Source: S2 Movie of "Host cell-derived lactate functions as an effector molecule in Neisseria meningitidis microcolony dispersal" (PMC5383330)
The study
The authors use live-cell time-lapse microscopy to follow microcolonies, which are aggregates that meningococci form through pilus-pilus interactions and from which bacteria can later detach. They test whether human epithelial cells, or medium in which such cells were kept, affect the microcolonies.

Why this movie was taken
It is the control for a companion movie in which medium conditioned by human FaDu pharyngeal cells is added. Here bacteria (by the text, wild-type serogroup C strain FAM20) formed microcolonies in liquid DMEM with 1% serum for 3 h at 37°C and 5% CO2, without host cells in the well; then fresh, non-conditioned DMEM was gently added at a 1:1 volume ratio. Single panel, greyscale, with no fluorescent marker described. Objective 20x or 40x; no scale bar or clock in the frames seen. The movie starts 10 min after the addition and lasts 20 min (83 frames, so about 15 s apart if evenly spaced; the interval is not stated for this movie).

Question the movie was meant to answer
What happens to preformed microcolonies, and to the bacteria in and around them, during this period after non-conditioned medium is added?

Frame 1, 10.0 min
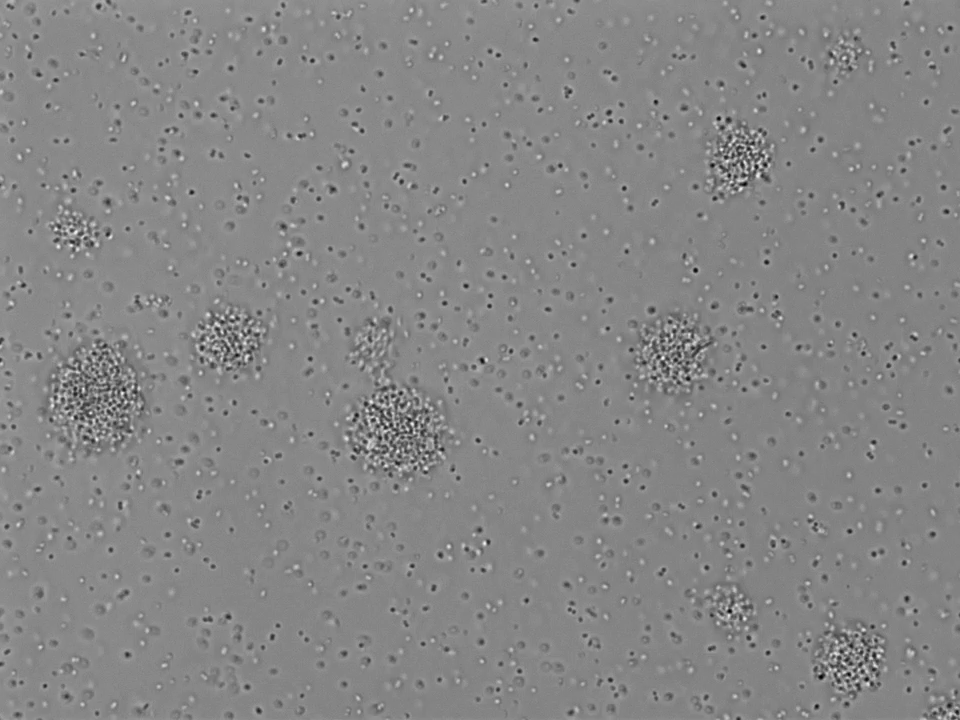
Meningococci, paired round cells about a micrometre across, hold each other in microcolonies through type IV pili. Known from other work, these fibres extend, bind the pili of neighbours and are pulled back by the retraction motor PilT, so each aggregate is a constantly renegotiated tug-of-war that behaves much like a viscous droplet: it rounds up, fuses with neighbours and can release cells when pilus contacts weaken. Detachment would let bacteria spread to new sites on the mucosa. Here no host cell is present, and the added medium has not touched one, so the movie tests whether dilution, fresh nutrients and gentle mixing alone loosen the colonies.

Ten minutes after the addition, the colonies are still standing. About ten are in view, from small loose clusters to large, densely packed, roughly round ones, which suggests that pilus-mediated cohesion is holding. One large colony is joined by a narrow bridge of bacteria to a smaller, sparser cluster, possibly an early fusion, though a single frame cannot exclude separation. Many single cells and pairs lie between the colonies at several depths. They may never have joined, or may have been shed or stirred loose; only later frames can show whether their number grows at the colonies' expense.

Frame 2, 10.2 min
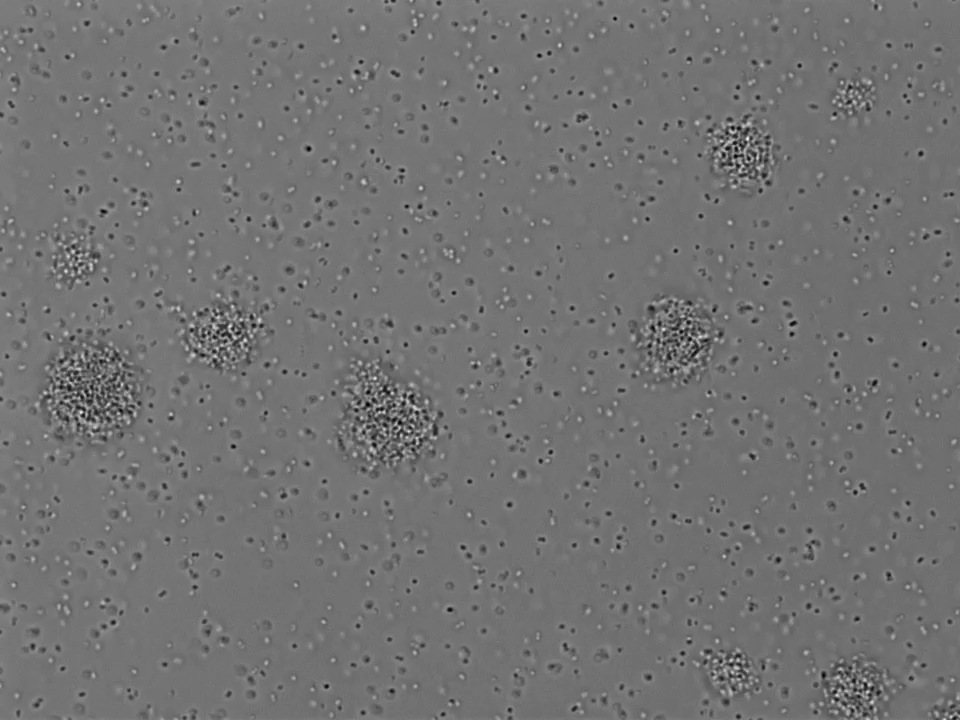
The smaller cluster is joining the large colony, which favours fusion over separation for the bridged pair. In about 15 s the gap has closed, and the cluster now sits against the large colony as a broad shoulder. Pilus retraction across the bridge probably helped draw the two together, but flow may have done much of the work: other small colonies moved the same way, farther than most large ones. Some overlap at different depths is also possible. The shoulder has not been absorbed, as expected if contact is quick but cells then rearrange slowly through pili that bind and release.

The medium-sized colony nearby now has a short arm of cells on the side where a loose string of bacteria lay, so it has perhaps captured that string.

The other colonies remain dense and cohesive. The free bacteria have been reshuffled without an obvious rise in number, so there is no sign of dispersal yet.

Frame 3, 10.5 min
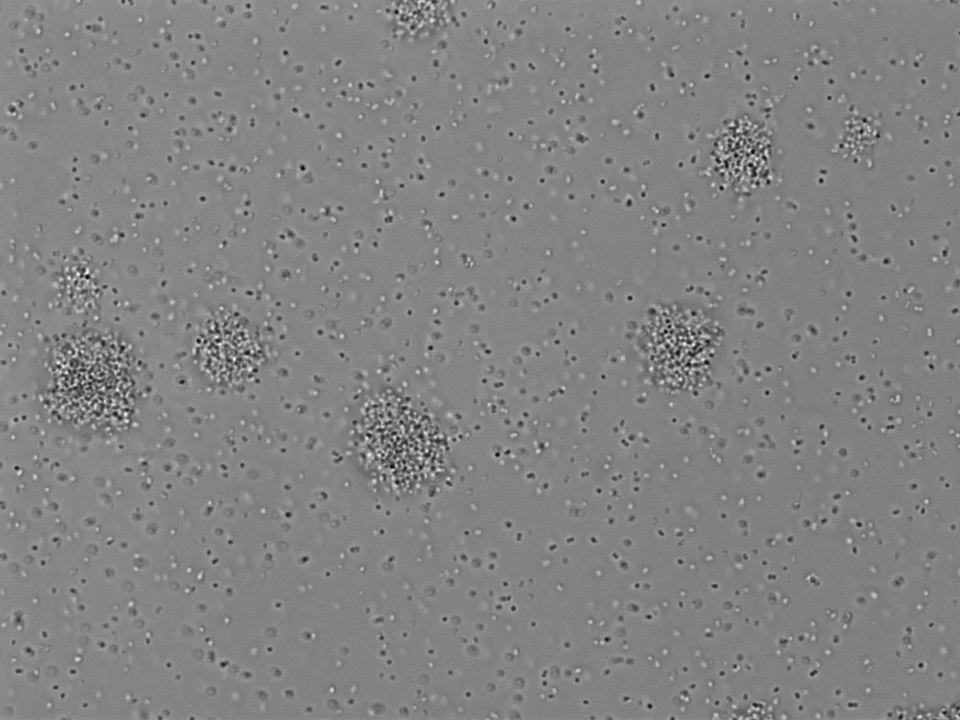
The fused colony is rounding up, much as a viscous droplet would. In about 15 s the shoulder has merged into a single, slightly elongated oval with no neck, so the slow absorption I expected was wrong. Cells probably moved past one another as pilus contacts broke and re-formed, with retraction pulling the outline in. The cluster sliding above or below the large colony could look similar.

The medium-sized colony has also lost its arm and become rounder. It may have drawn those cells in, but it could have shed them or turned.

Small colonies have again moved together in one direction, some out of view, while most large ones barely shifted. This suggests residual flow or settling carries the lighter aggregates, and it has brought one sparse cluster almost against the leftmost large colony without clear fusion. Free bacteria show no obvious increase, so the colonies are still reorganising rather than dispersing.

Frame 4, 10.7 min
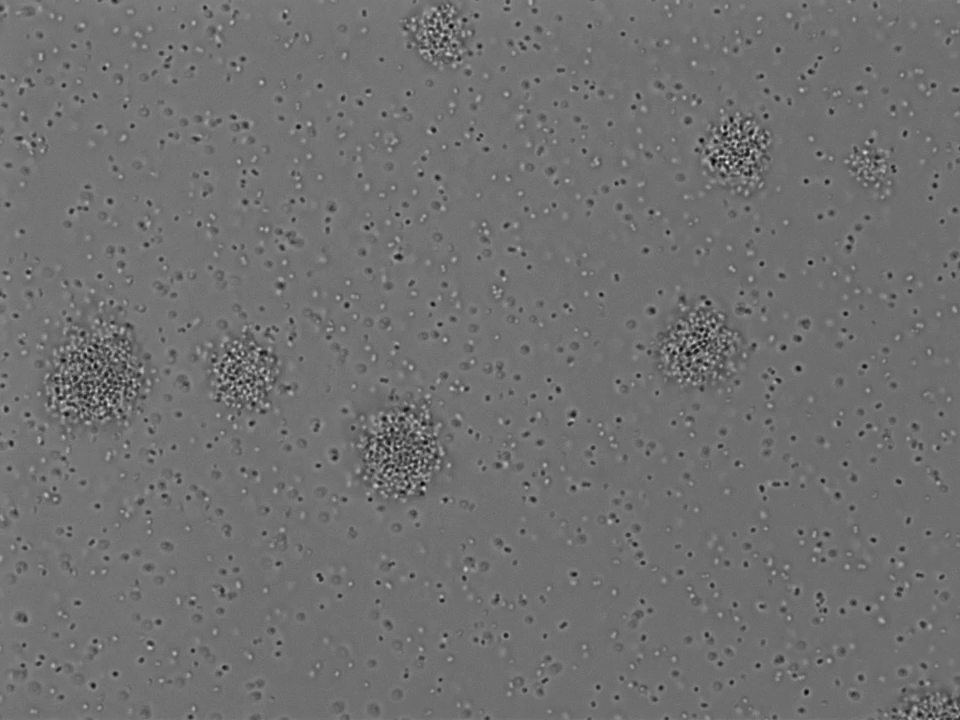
The leftmost large colony appears to be taking in the sparse cluster that had drifted up to it. The cluster is no longer separate, and the colony is slightly larger, with loosely held cells fringing the side where the cluster approached. The colony's centre has also shifted slightly toward that side, against the drift of the small colonies, as expected if retracting pili pull both partners together. However, the drift alone would have carried the cluster over the colony's edge, so overlap at different depths remains possible until they move on as one.

The large central colony has gone from elongated to nearly round, consistent with cells exchanging pilus contacts until the aggregate becomes compact, although rotation could look the same.

Small colonies are still carried the same way, so flow probably supplies the encounters and pili make them stick. Free bacteria show no clear increase, and the colonies remain dense: fresh medium has not triggered visible dispersal.

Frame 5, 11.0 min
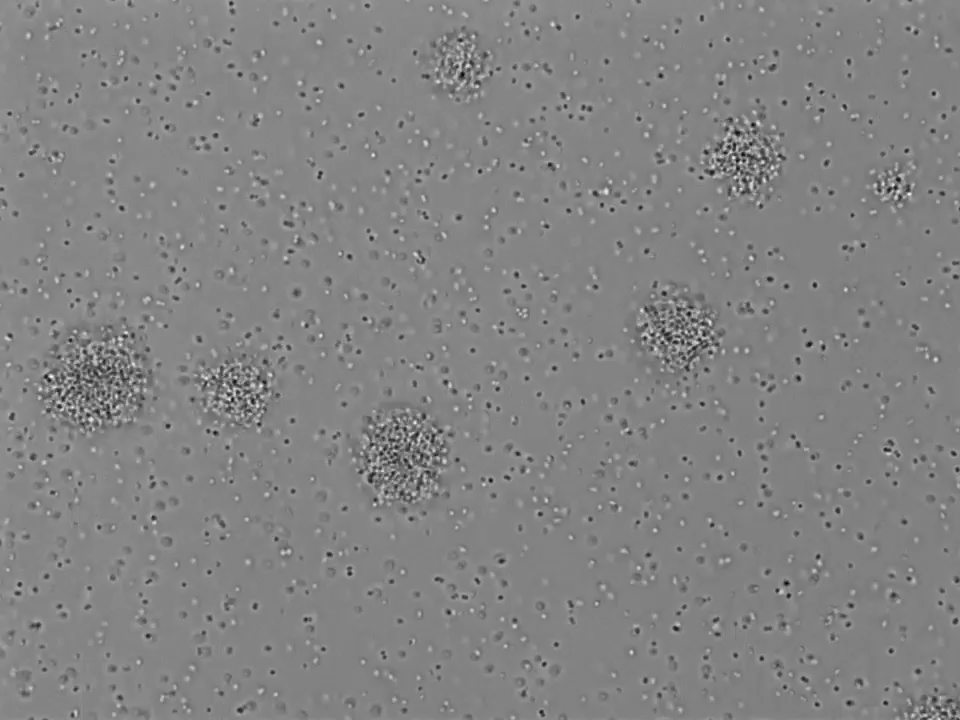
The microcolonies are holding together while they keep reshaping. The leftmost large colony has stayed one mass, slightly broader and with less loose fringe on its upstream side, while smaller colonies were carried on. That supports real fusion with the sparse cluster rather than overlap, with fringe cells probably reeled in by retracting pili. The central large colony is also smoother and rounder. By contrast, the large colony next to the small, isolated one has become lobed, so compaction is not uniform; cells may be joining or loosening there, or it may have turned.

One dense colony moved about as far as the small ones but in nearly the opposite direction, so the single shared drift I described is too simple. With no other colony close by on that side, pulling by a partner is unlikely; an eddy, a different depth or pili gripping the well bottom could explain it.

Free bacteria are reshuffled but not clearly more numerous, so there is still no visible dispersal.

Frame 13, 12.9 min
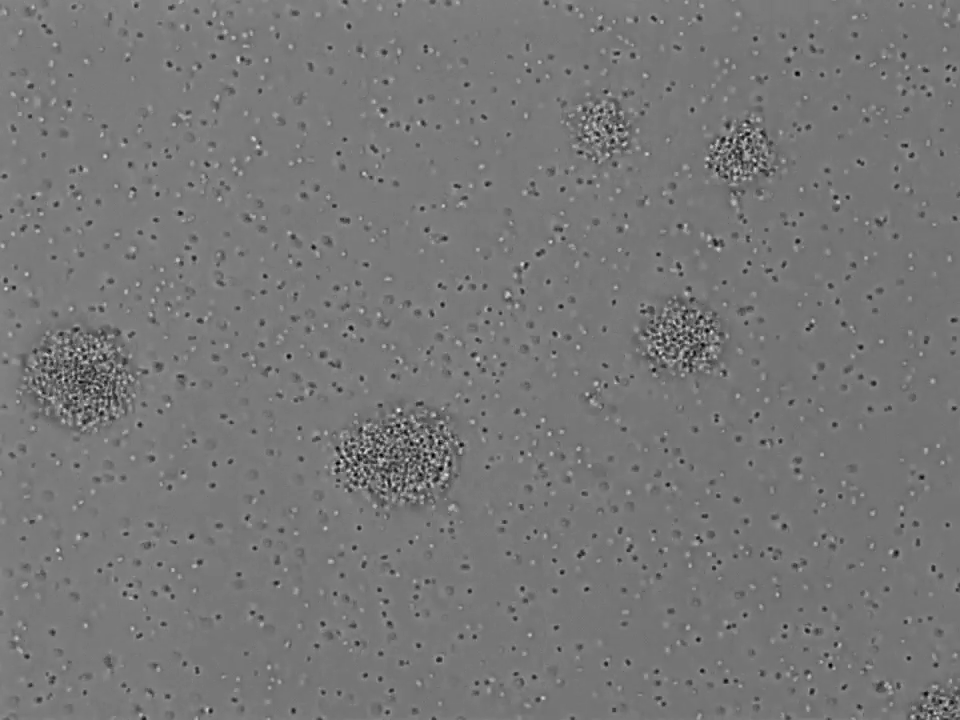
Two more microcolonies have fused. The sparse colony beside the leftmost large one drifted for over a minute toward the central colony, then closed the last gap in about 15 s, between 12.2 and 12.4 min, faster than at any step of the previous minute and faster than the small groups around it drifted. They first formed a notched, pear-shaped mass, plain by 12.7 min, which smoothed into one broad oval in about another 15 s. That speed-up near contact fits flow bringing colonies within reach and retracting pili then reeling them together; the notch probably filled as cells slid past one another while pili unbound and rebound. Overlap at different depths is less likely now that both share one outline.

The lobed colony was not breaking up: it is rounder and smaller, probably compacted, though it may have lost some cells. A smaller colony is drifting toward it without contact. The isolated small colony blurred and is gone, most likely carried out of view. Free bacteria show no clear increase, so cohesion still outweighs dispersal.

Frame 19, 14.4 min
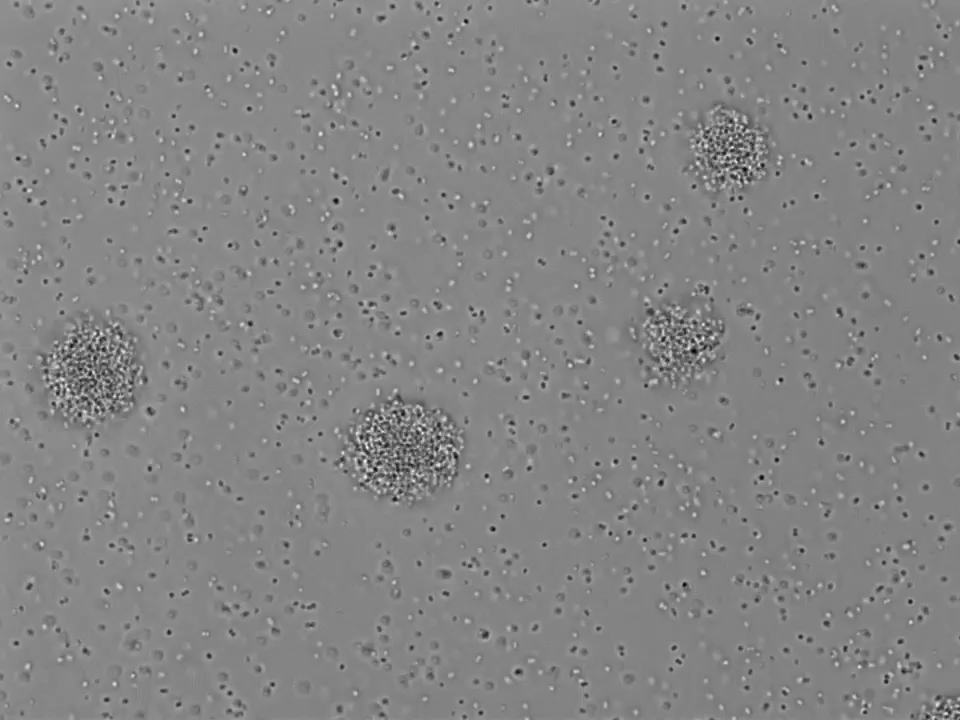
Two more microcolonies have fused, and this time the whole sequence is visible. The smaller colony beside the formerly lobed one drifted steadily closer, then covered the remaining gap in about 15 s, clearly faster than before, while its larger partner barely moved. This is the second such jump near contact, which strengthens the idea that flow brings colonies within pilus reach and retraction pulls them in. The joined pair was elongated at first, shortened within about 15 s and was round about 15 s later. The product is only modestly wider than its larger partner, as expected if the cells rearranged into a roughly spherical mass, though minor loss cannot be excluded.

The central colony has also relaxed from oval to nearly round, so that fusion is complete. The medium-sized colony ends with a more ragged edge, perhaps from cells joining, loosening or turning. A tiny loose cluster beside it is no longer recognisable; it may have dispersed or left focus. Free bacteria show no clear rise, so the larger colonies are coalescing, not dispersing.

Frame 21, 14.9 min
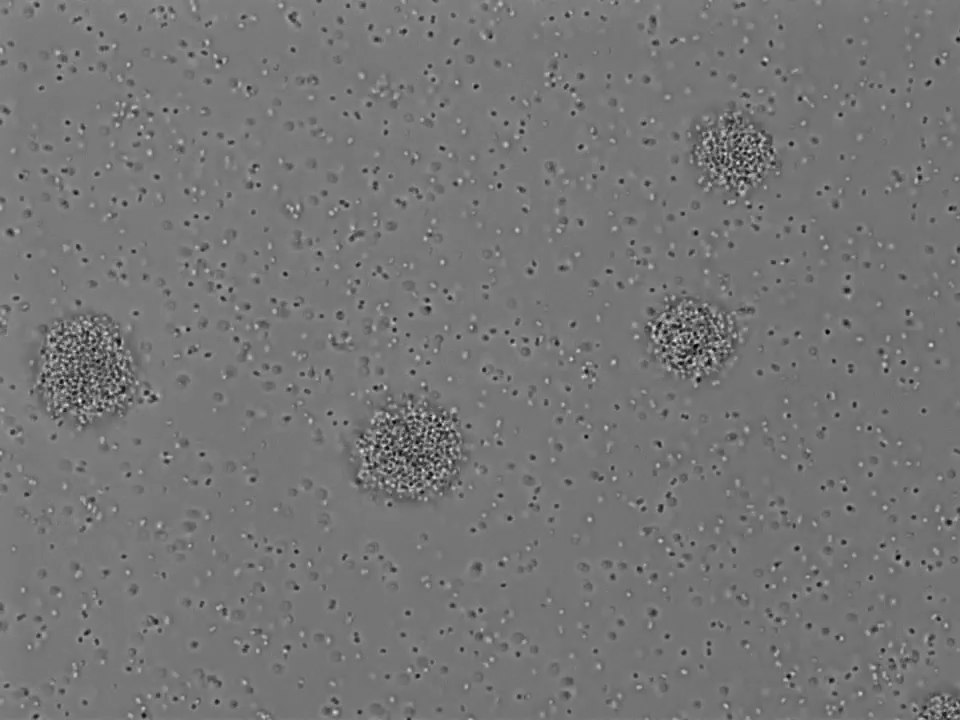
The microcolonies are still compacting, with no new fusion between large colonies. The medium-sized colony has pulled its ragged edge into a denser, nearly round outline, mostly within about 15 s. That argues against its raggedness at 14.4 min being the start of dispersal. Pilus retraction probably drew loosely held rim cells inward, though turning or a slightly different focal depth could contribute. A dark speck just off its side stays at one spot while the colony shifts toward it, so it is a fixed mark, not a group of bacteria being captured.

The central colony now looks round and only fluctuates slightly in outline, as unmerged colonies do, so its fusion has indeed relaxed. The leftmost colony runs the other way, becoming somewhat squarer, with a small clump now at its edge. Its cells may be joining or leaving, so this one needs following.

Free bacteria are reshuffled without a clear increase. Local rearrangement therefore continues while cohesion holds, as expected if fresh medium alone does not trigger rapid dispersal.

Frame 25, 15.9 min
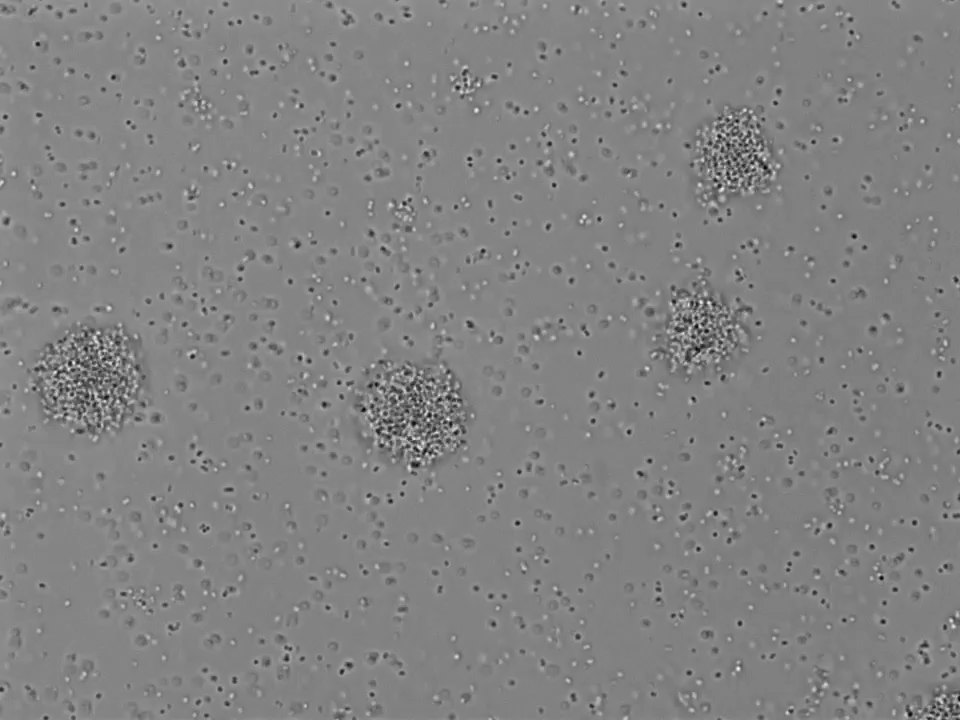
The leftmost microcolony answers the question left open at 14.9 min: it was most likely taking cells in. Within about 15 s the small clump was no longer distinct at its edge and the squarish outline had rounded, and the colony ends slightly broader, as expected if pilus contacts break and re-form until the newcomers are absorbed. The uppermost large colony has probably captured a small cluster too: one came up just beneath it and now forms a loose fringe along its rim.

Among the free bacteria, loose groups have drawn into small clumps, one passing from scattered cells to a string to a rounder cluster. This may be new aggregation, though focus could contribute.

The medium-sized colony has become ragged again, mainly in the last 15 s, so its compaction at 14.9 min was not lasting. Cells may be loosening there, but turning or a focal shift is equally possible. The central colony drifted steadily, widened briefly and rounded again. Free bacteria do not clearly increase, so there is still no general dispersal.

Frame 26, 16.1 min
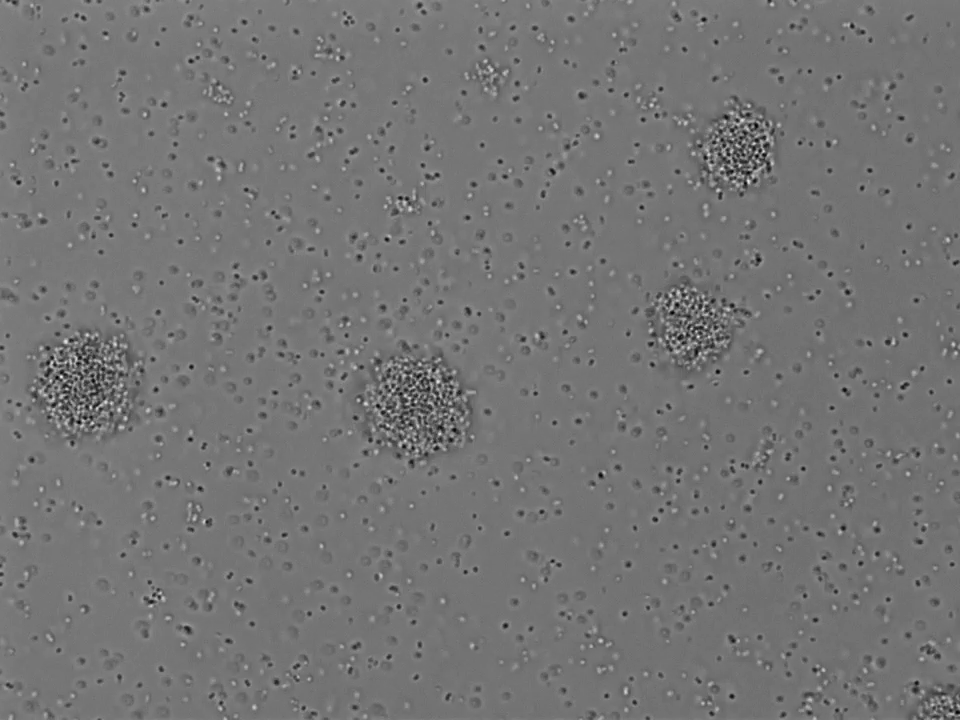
The medium-sized microcolony has tightened again: its ragged rim of 15.9 min is now a denser, nearly round outline after about 15 s. It now touches the fixed speck beside it, so the small point on that side is not a tuft of cells. The tightening weakens the idea that it was starting to break up. Its edge seems to fluctuate, probably because rim cells swing out as pili let go and are reeled back as others retract, though turning or a small focal change could add to the effect.

The uppermost colony has lost the loose fringe beneath it and is rounder without being clearly larger. The captured cells may have been absorbed, but they could equally have drifted past at another depth, so I called that capture too confidently.

The leftmost and central colonies keep their size and packing. Small clusters are still carried along, and one near the top looks looser. Free bacteria do not clearly increase, so these rim changes do not add up to dispersal.

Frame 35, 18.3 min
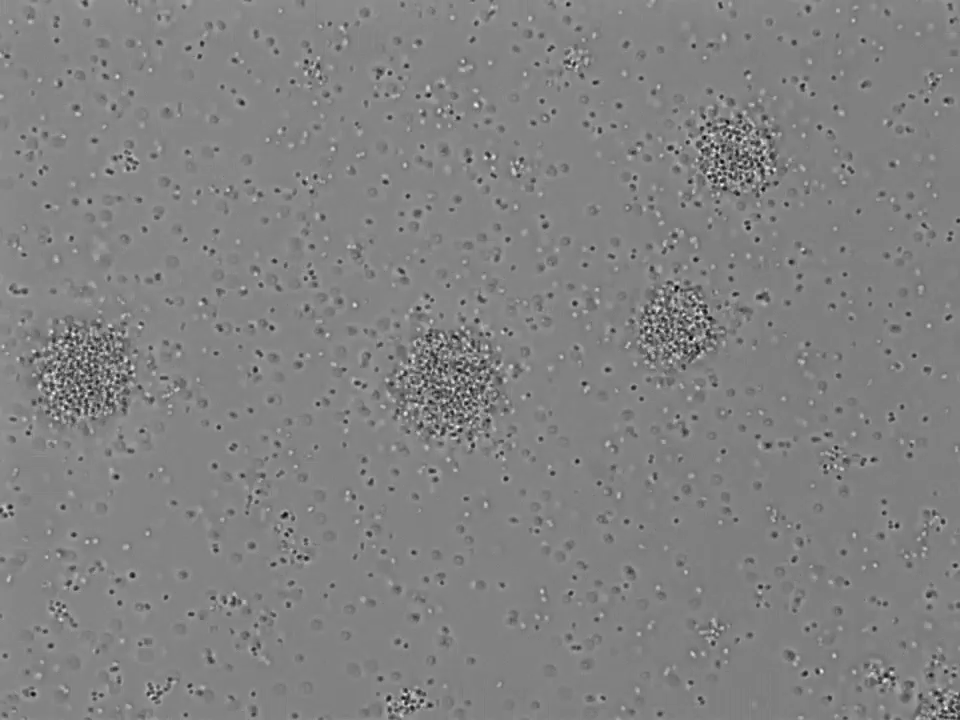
All four large microcolonies have gained a halo of loosely placed cells, while their dense cores stay intact. By about 18 min there are roughly twice as many cells just outside the rims as at 14–16 min, whereas the open medium between colonies has not become more crowded. Small clusters have also multiplied, and the shared drift has slowed since the first minutes. The halo may be rim cells held by fewer pili, or passing bacteria and clusters gathering as they settle and are no longer swept past. Real shedding that spreads through the medium should raise the free count, which it does not; a small focal change could exaggerate the looseness.

The medium-sized colony reshapes reversibly, going flat-topped and almost triangular by 16.8 min, then rounding over roughly 30 s. That fits pilus contacts breaking and re-forming under uneven pulling, though turning would also change its outline.

The central and medium-sized colonies are closer, mainly because the central one drifted with the small clusters, so flow explains the approach without pilus pulling. No large colonies fused, and there is still no general dispersal.

